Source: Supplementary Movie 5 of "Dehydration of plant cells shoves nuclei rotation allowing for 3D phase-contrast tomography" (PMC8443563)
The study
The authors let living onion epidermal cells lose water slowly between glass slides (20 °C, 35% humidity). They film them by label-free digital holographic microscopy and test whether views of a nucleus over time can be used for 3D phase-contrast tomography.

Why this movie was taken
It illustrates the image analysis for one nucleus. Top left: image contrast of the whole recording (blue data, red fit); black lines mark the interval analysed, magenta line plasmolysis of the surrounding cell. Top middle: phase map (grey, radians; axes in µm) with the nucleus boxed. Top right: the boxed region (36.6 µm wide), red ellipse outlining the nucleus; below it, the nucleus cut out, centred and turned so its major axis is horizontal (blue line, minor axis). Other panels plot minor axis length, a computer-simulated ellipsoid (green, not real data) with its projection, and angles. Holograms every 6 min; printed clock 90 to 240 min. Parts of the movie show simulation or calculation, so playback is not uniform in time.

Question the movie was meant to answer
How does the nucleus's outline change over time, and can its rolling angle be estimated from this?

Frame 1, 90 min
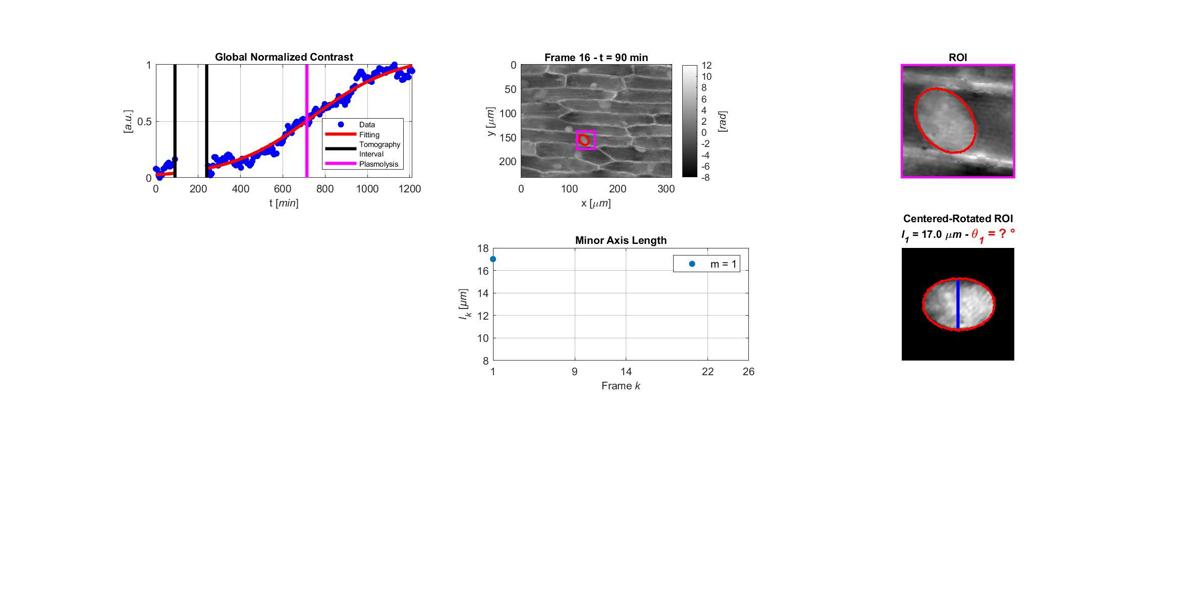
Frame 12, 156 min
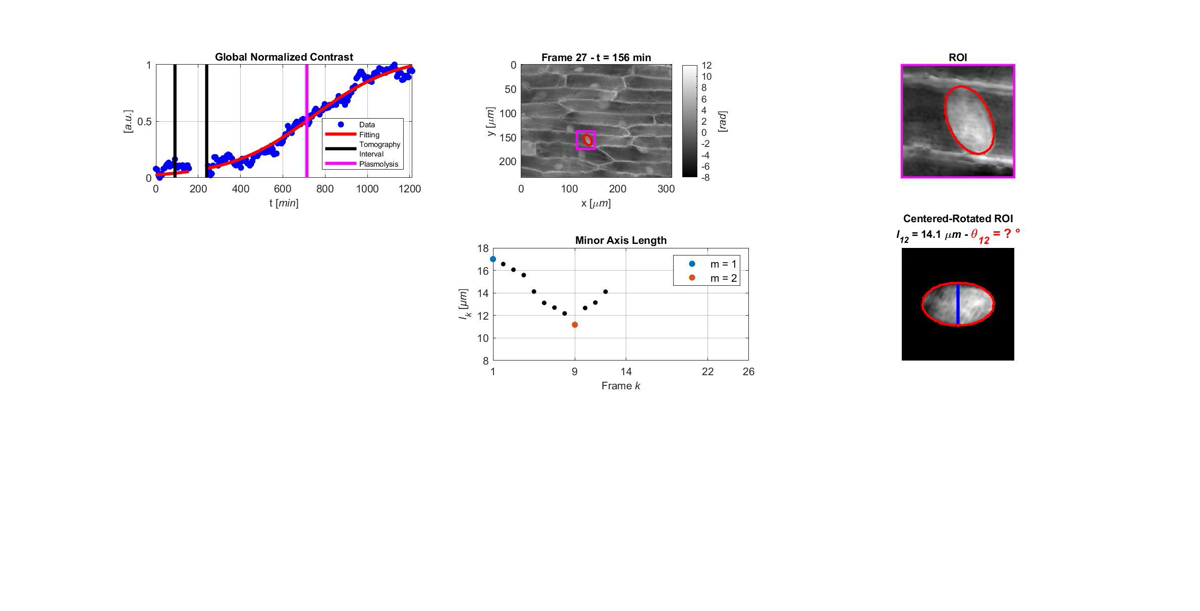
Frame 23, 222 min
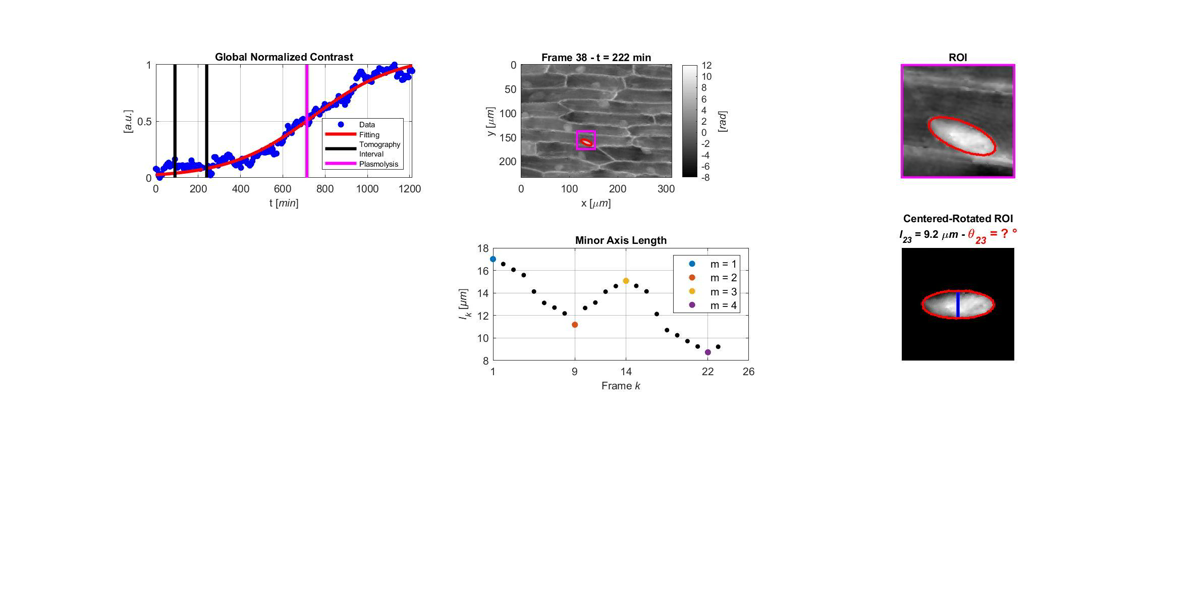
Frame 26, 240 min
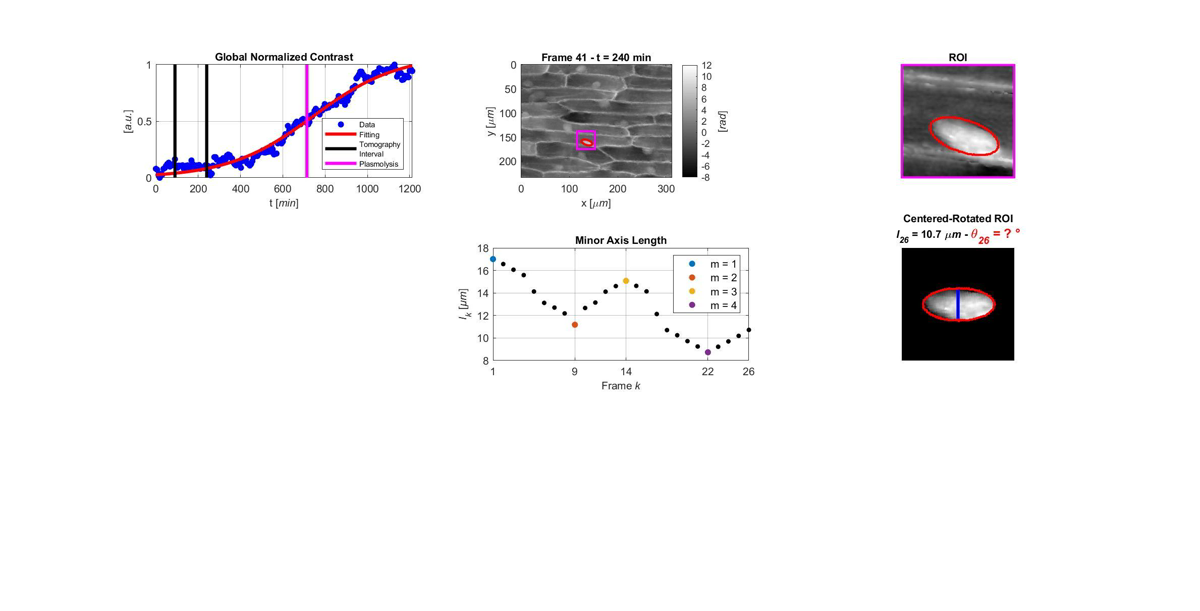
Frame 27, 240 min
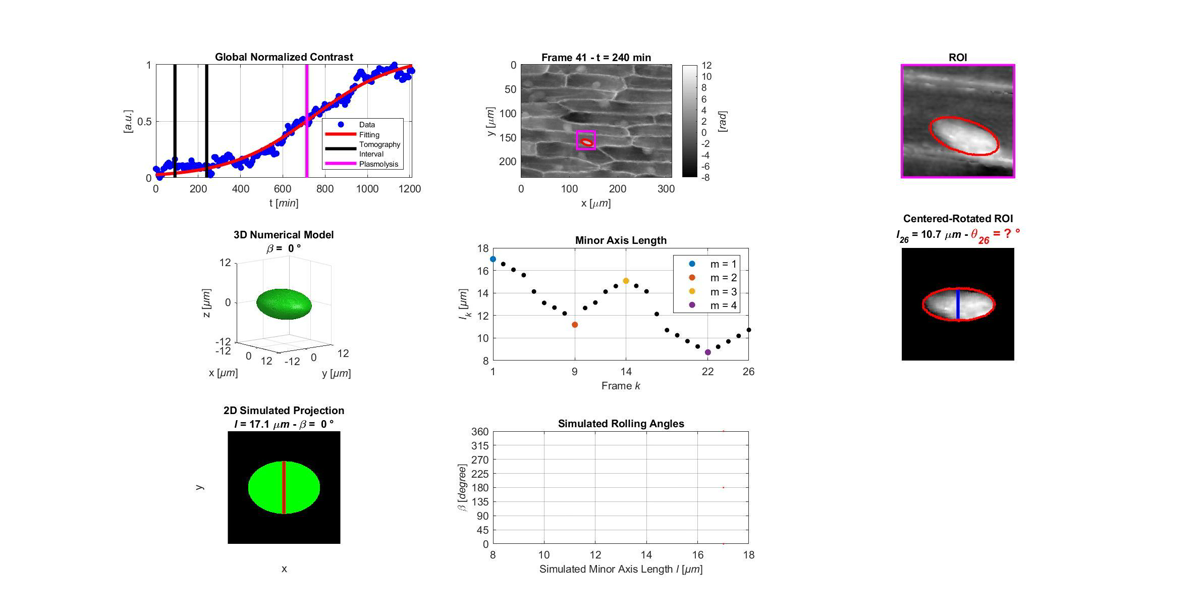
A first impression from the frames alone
The nucleus shows nearly the same, unmirrored internal pattern on both sides of each width extreme, which suggests rocking rather than onward rolling. Seen: my notes record alike views at matching widths (114 and 156 min at 14.1 µm; 126 and 144 min at 12.7 µm; 162 and 174 min). The 180 min view resembles the 156 min view and not the mirror image of the 114 min view. The analysis places 114 min at 41° and 180 min at 221°, half a turn apart. Established: a rigid body seen in projection half a turn later must appear mirrored about its roll axis. Inference: the nucleus probably turned back, so its cytoplasmic attachments would act as a reversible or restoring constraint rather than a free roller. A reversible squeeze would also preserve the pattern, and chromatin movement could blur the mirror test.

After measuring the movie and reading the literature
An onion nucleus rocks or flexes, not rolls
In one drying onion cell, a nucleus reported to roll through most of a full turn keeps the same unflipped internal pattern when its outline stops narrowing and again when it stops widening, so it more likely rocked back and forth or was reversibly reshaped.

Two tests are missing: nothing here separates rocking from a reversible squeeze, and the finding cannot be repeated, because no other nucleus in the five movies opened is large enough. This is one nucleus and two turning points.

As onion epidermal cells dry, their flattened nuclei change apparent outline. The source paper reads this nucleus as a plate rolling steadily about its long axis, through about 295° in 2.5 h, and builds a 3D map from that. Its angles come only from outline width, which cannot tell rolling on from turning back; the authors state that they assume another 90° at each extreme.

The internal texture can test this. I took the clean cut-outs, equalised width, removed the smooth brightness dome and compared views directly and mirrored. Across the width maximum at 168 min, the 162 and 174 min views match at 0.75 directly and 0.01 mirrored. Across the minimum at 138 min, the 126 and 144 min views match at 0.49 and 0.07. Direct beats mirrored at both in all five analysis settings. Frames around both extremes are as alike as other neighbours, although the printed angles need a jump of at least about 55°. In well-displaced pairs the texture travels with the nucleus; two pairs with little displacement could not be separated from a static pattern.

Could internal remodelling hide a real roll? In simulated ellipsoids with remodelling and four texture scales, onward rolling reached the observed value in 0 of 40 runs on each of four statistics. The model is imperfect: rocking reached the 168 min matched value in only 4 of 40 runs, and an earlier version without remodelling let rolling come close there, so the 138 min case is firmer. The outline agrees: neither extreme reaches the expected edge-on or face-on width, and drift along the cell reverses at 168 min.

Evidence against: 114 and 144 min slightly favour the mirror (0.39 vs 0.30). The 114/180 comparison is inconclusive (0.39 direct, 0.27 mirrored), because with remodelling even a true roll would give a poor mirrored match.

How the outline reverses is untested. A squeeze fits about as well as rocking, and integrated phase is too unsteady to decide. Cytoplasmic attachments as a restoring force are speculation.

The paper's Figs 1 and 3-6, supplement text and the passages I read contain no such test, and nine searches found none. The nearest opened outside work, PMC5323858, rotates cells at known angles. What is left as new is that the angles behind one published tomogram are probably folded. Faster holograms or landmarks followed in 3D would settle it.

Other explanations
1. Onward rolling as published (about 10%). For: fits the width curve; 114/144 slightly prefers the mirror; a low 114/180 mirrored match does not exclude it, since remodelling lowers the expected value to 0.16±0.10 (data 0.18 over four such pairs). Against: 0 of 40 runs on each of four statistics.
2. Reversible squeeze without rotation (about 22%). For: fits the same statistics about as well as rocking (168-min matched value reached in 7 of 40 runs against 4 of 40). Against: constant major axis and smooth position changes; neither is decisive. At fixed time lag, similarity follows folded angle over k1-16 (partial r -0.51) but not over k5-16 (0.07).
3. Reorientation about other axes (about 13%). In-plane angle goes from 50-66° to 18°, mostly at 180-204 min.
4. Static coherent noise, repeated frames or smoothing (about 5%). Against: the nucleus-registered control in well-displaced pairs. Not excluded for pairs with little displacement, such as 150/174.
5. Brightness dome: explains coarse similarity, high both ways, not the band-passed difference.

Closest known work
Nearest, opened: PMC8443563, same nucleus and width curve; reads it as onward rolling to about 295°, by assumption. New here: the texture test of that assumption, and its failure at 2 of 2 local extremes in one nucleus.
PMC5323858 (opened in passages): full 360° tomography of suspended cells with imposed dielectrophoretic rotation and known viewing angle; no spontaneous nuclear motion, so the fold ambiguity does not arise.
Abstract openings only: PMC10762230 (optically rotated cells), PMC12521481 (flowing leukaemia cells), PMC4752345 (back-and-forth translation of migrating nuclei).
Back-and-forth nuclear rotation in animal cells is a lead from memory, not tested. Nine searches found no plant example and no critique of this angle recovery.

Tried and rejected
Coarse correlations: uninformative, dome high both ways. Rigid simulation without remodelling: would make 114/180 decisive (mirrored 0.8-1.0) but over-predicts long-lag similarity; replaced by checks. Third extreme (216 min): matched pairs 0.61, above rolling (0.18-0.29) but also above rocking (0.21-0.52); not counted, because the printed angles there differ little and the model under-predicts. Integrated phase not conserved (139-243 arbitrary units), so cannot separate rolling from squeezing. Mirrored match against distance from half a turn: partial r 0.37 for k1-16 (wrong sign for rolling), -0.01 for all frames. Image-registered control not separable for 150/174 and 144/168. Unmirrored drop to 0.44 at 168 min if no shift search is allowed, so that step depends on alignment. Nuclei D and E in Movie 8 segmented badly.

